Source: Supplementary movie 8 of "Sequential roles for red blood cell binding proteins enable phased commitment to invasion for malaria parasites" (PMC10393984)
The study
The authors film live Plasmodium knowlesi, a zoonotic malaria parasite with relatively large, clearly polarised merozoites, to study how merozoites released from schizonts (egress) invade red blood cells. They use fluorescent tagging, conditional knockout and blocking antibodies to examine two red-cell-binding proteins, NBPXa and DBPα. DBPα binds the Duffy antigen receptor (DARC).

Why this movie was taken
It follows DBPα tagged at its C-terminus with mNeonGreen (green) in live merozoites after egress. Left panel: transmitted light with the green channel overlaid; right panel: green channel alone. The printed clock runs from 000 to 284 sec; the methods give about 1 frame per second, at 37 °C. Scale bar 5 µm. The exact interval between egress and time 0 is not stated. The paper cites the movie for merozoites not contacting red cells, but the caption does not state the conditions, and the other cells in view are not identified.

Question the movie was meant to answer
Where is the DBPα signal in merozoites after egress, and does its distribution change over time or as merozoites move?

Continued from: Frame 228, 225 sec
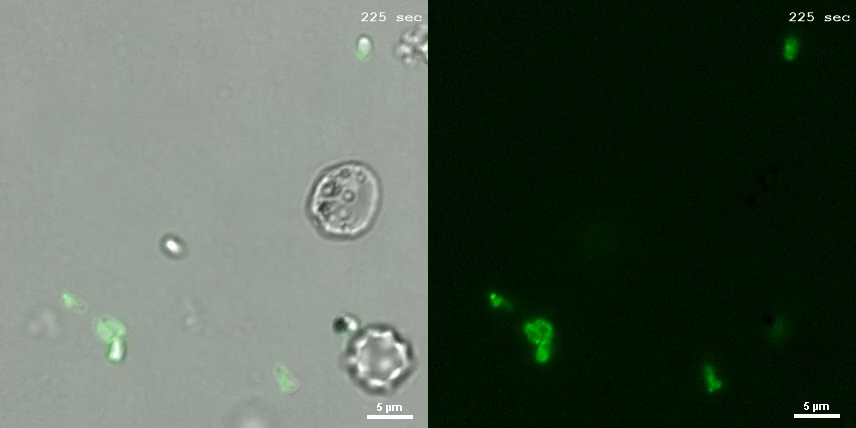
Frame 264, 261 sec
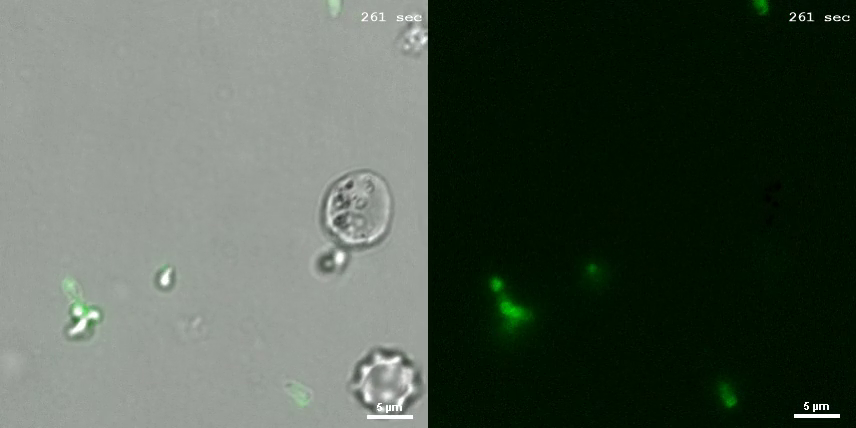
The merozoite tied to the probable residual body leaves the spiky cell without engaging it, then reaches the granular cell. The pair travels about 7 µm between 225 and 261 seconds while the spiky cell drifts the opposite way, so bulk flow is an unlikely cause. At 247 and again at 255 seconds the merozoite sits between the granular cell and the dark body, apparently touching or overlapping the cell. Between 251 and 254 seconds its DBPα comes into focus as one compact spot close to the cell's edge, but the merozoite is foreshortened and the dark body overlaps it, so I cannot say that the DBPα-rich pole makes the contact. The cell shows no clear indentation. Its dark granules block light in the fluorescence channel as the residual body does, so they are probably haemozoin, and the cell may be an infected cell or a phagocyte rather than a fresh target.

The pale rod again shows a sharp DBPα spot when it turns end-on at 243 and 255 seconds. The separated merozoite re-joins its sisters with its bright end still outward. At 249 seconds the whole group's DBPα blurs while every cell defocuses, then returns by 255, so the tagged part of the protein was not lost; a C-terminal tag could not report loss of the extracellular region alone.

The free merozoite briefly shows a brighter spot at its broad end at 237 seconds, then uneven patches again. Orientation can explain that flicker, but the spot's typical share of the signal stays near 27%, so the early polarity has not returned.

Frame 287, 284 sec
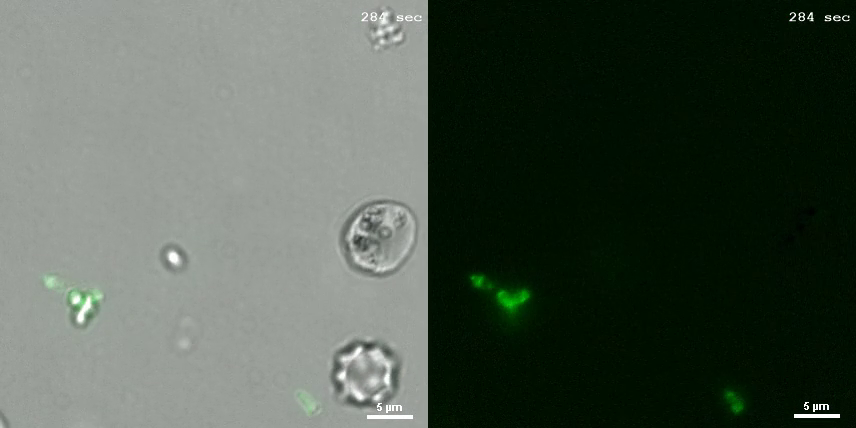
The merozoites end the movie without a visible invasion, their DBPα still uneven but less polarised than at the start. The residual-body pair moves over or under the granular cell from about 264 seconds: a dark patch, probably the residual body, overlies that cell near its margin, and a pale, defocused body juts from the edge at 268 and 272–275 seconds before both are lost. The pair probably slipped above or below it; I see no indentation and no DBPα spot there, though entry out of focus cannot be excluded.

The outermost clustered merozoite swings outward without breaking free, its brightest DBPα distal and a faint trail toward its sisters, as expected for continued basal adhesion. The sisters settle into a V with brighter tips. The pale rod's signal fades with focus.

The merozoite near the spiky cell hardly moves and keeps several puncta. Its brightest spot region holds about 28% of the signal, against 39% at 47–67 seconds, and the difference between its two ends has more than halved. In this one cell, followed almost throughout, DBPα has shifted from a dominant pole toward a wider distribution, without any visible red-cell contact.

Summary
Free *P. knowlesi* merozoites are polarised, probably gliding cells that concentrate the DARC-binding ligand DBPα at one pole. That pole is most likely the apex, because it leads during movement and sits at the broader end, as the apex does in gliding merozoites (PMC13212327). By 12 seconds several carry a compact DBPα spot with a short tail. Between about 15 and 34 seconds, and again near 71–74, they travel with that pole in front, on different headings and at up to about 1.7 µm per second, which favours gliding over bulk flow. Movement then fades: the merozoite followed longest slows from about 0.7 µm per second at 66–82 seconds to about 0.1, no more than drift, by the end. One merozoite drags the probable haemozoin-filled residual body; another seems to pull on it too until it springs back at 58–61 seconds. The remaining sisters string out, fold up and re-join, with bright ends outward, as basal adhesion would predict.

Weaker DBPα along the margins appears from about 22 seconds, and puncta and rear patches from about 61–66. By 189 seconds the merozoite near the spiky cell carries several puncta of similar strength. No merozoite visibly invades. The closest approach, at 247–265 seconds, is to a cell with haemozoin-like granules, which may not be a suitable target, and ends out of focus.

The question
The movie answers this in large part. DBPα starts mainly as one polar pool, at the leading end of moving cells, and becomes more widely spread without red-cell contact. In the one merozoite followed almost throughout, the brightest spot region holds about 39% of the signal at 47–67 seconds, 36% at 127–157, 30% at 157–187 and 27–28% afterwards, while the difference between its ends falls by more than half. Its focus is equally sharp throughout, dimming the early images to late brightness does not reproduce the fall, and clipping of the brightest early spots would only hide part of it. Short-term swings in pattern come from tilt and focus; the slow trend probably does not. The same measure falls similarly, 38% to 28%, in another movie of the set (movie 7), whose tagged protein I have not identified. Secretion onto the surface, with or without rearward transport, would explain the spread. In *P. falciparum*, low external potassium alone triggers microneme secretion (PMC2816683), so red-cell contact need not be required. This movie cannot show that DBPα reached the surface, and one cell cannot speak for all: the farther rod was already less polarised when it came into focus at 111 seconds.

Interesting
1. The probable residual body stays tied to a merozoite for over four minutes, with a granule in the gap at 52–59 and near 119 seconds. Two merozoites cross beside it at 39–45 seconds, so it may have passed from one to the other. In *P. falciparum* several merozoites can still be attached to the residual body late in segmentation (PMC7302870). Incomplete separation could hinder invasion. I am fairly confident of the attachment, not of its nature or cost. A membrane dye, electron microscopy and invasion rates of tethered against free merozoites would test it.

2. Sister merozoites separate and re-join with bright ends outward (104, 153, 225 and 261 seconds). Their bases may be sticky, or still joined by thin membrane. I am moderately sure of basal contact. Cytochalasin D would show whether separation needs actin, and basal markers would identify the contact.

3. DBPα spreads most between about 150 and 190 seconds, as the merozoite slows. Secreted ligand carried backward during gliding could be spent before a red cell is met. I am fairly confident of the spread and hold the cause tentatively. Three-dimensional imaging with surface antibody to the extracellular region and an apical marker, with and without secretion or motility inhibitors, would test it.

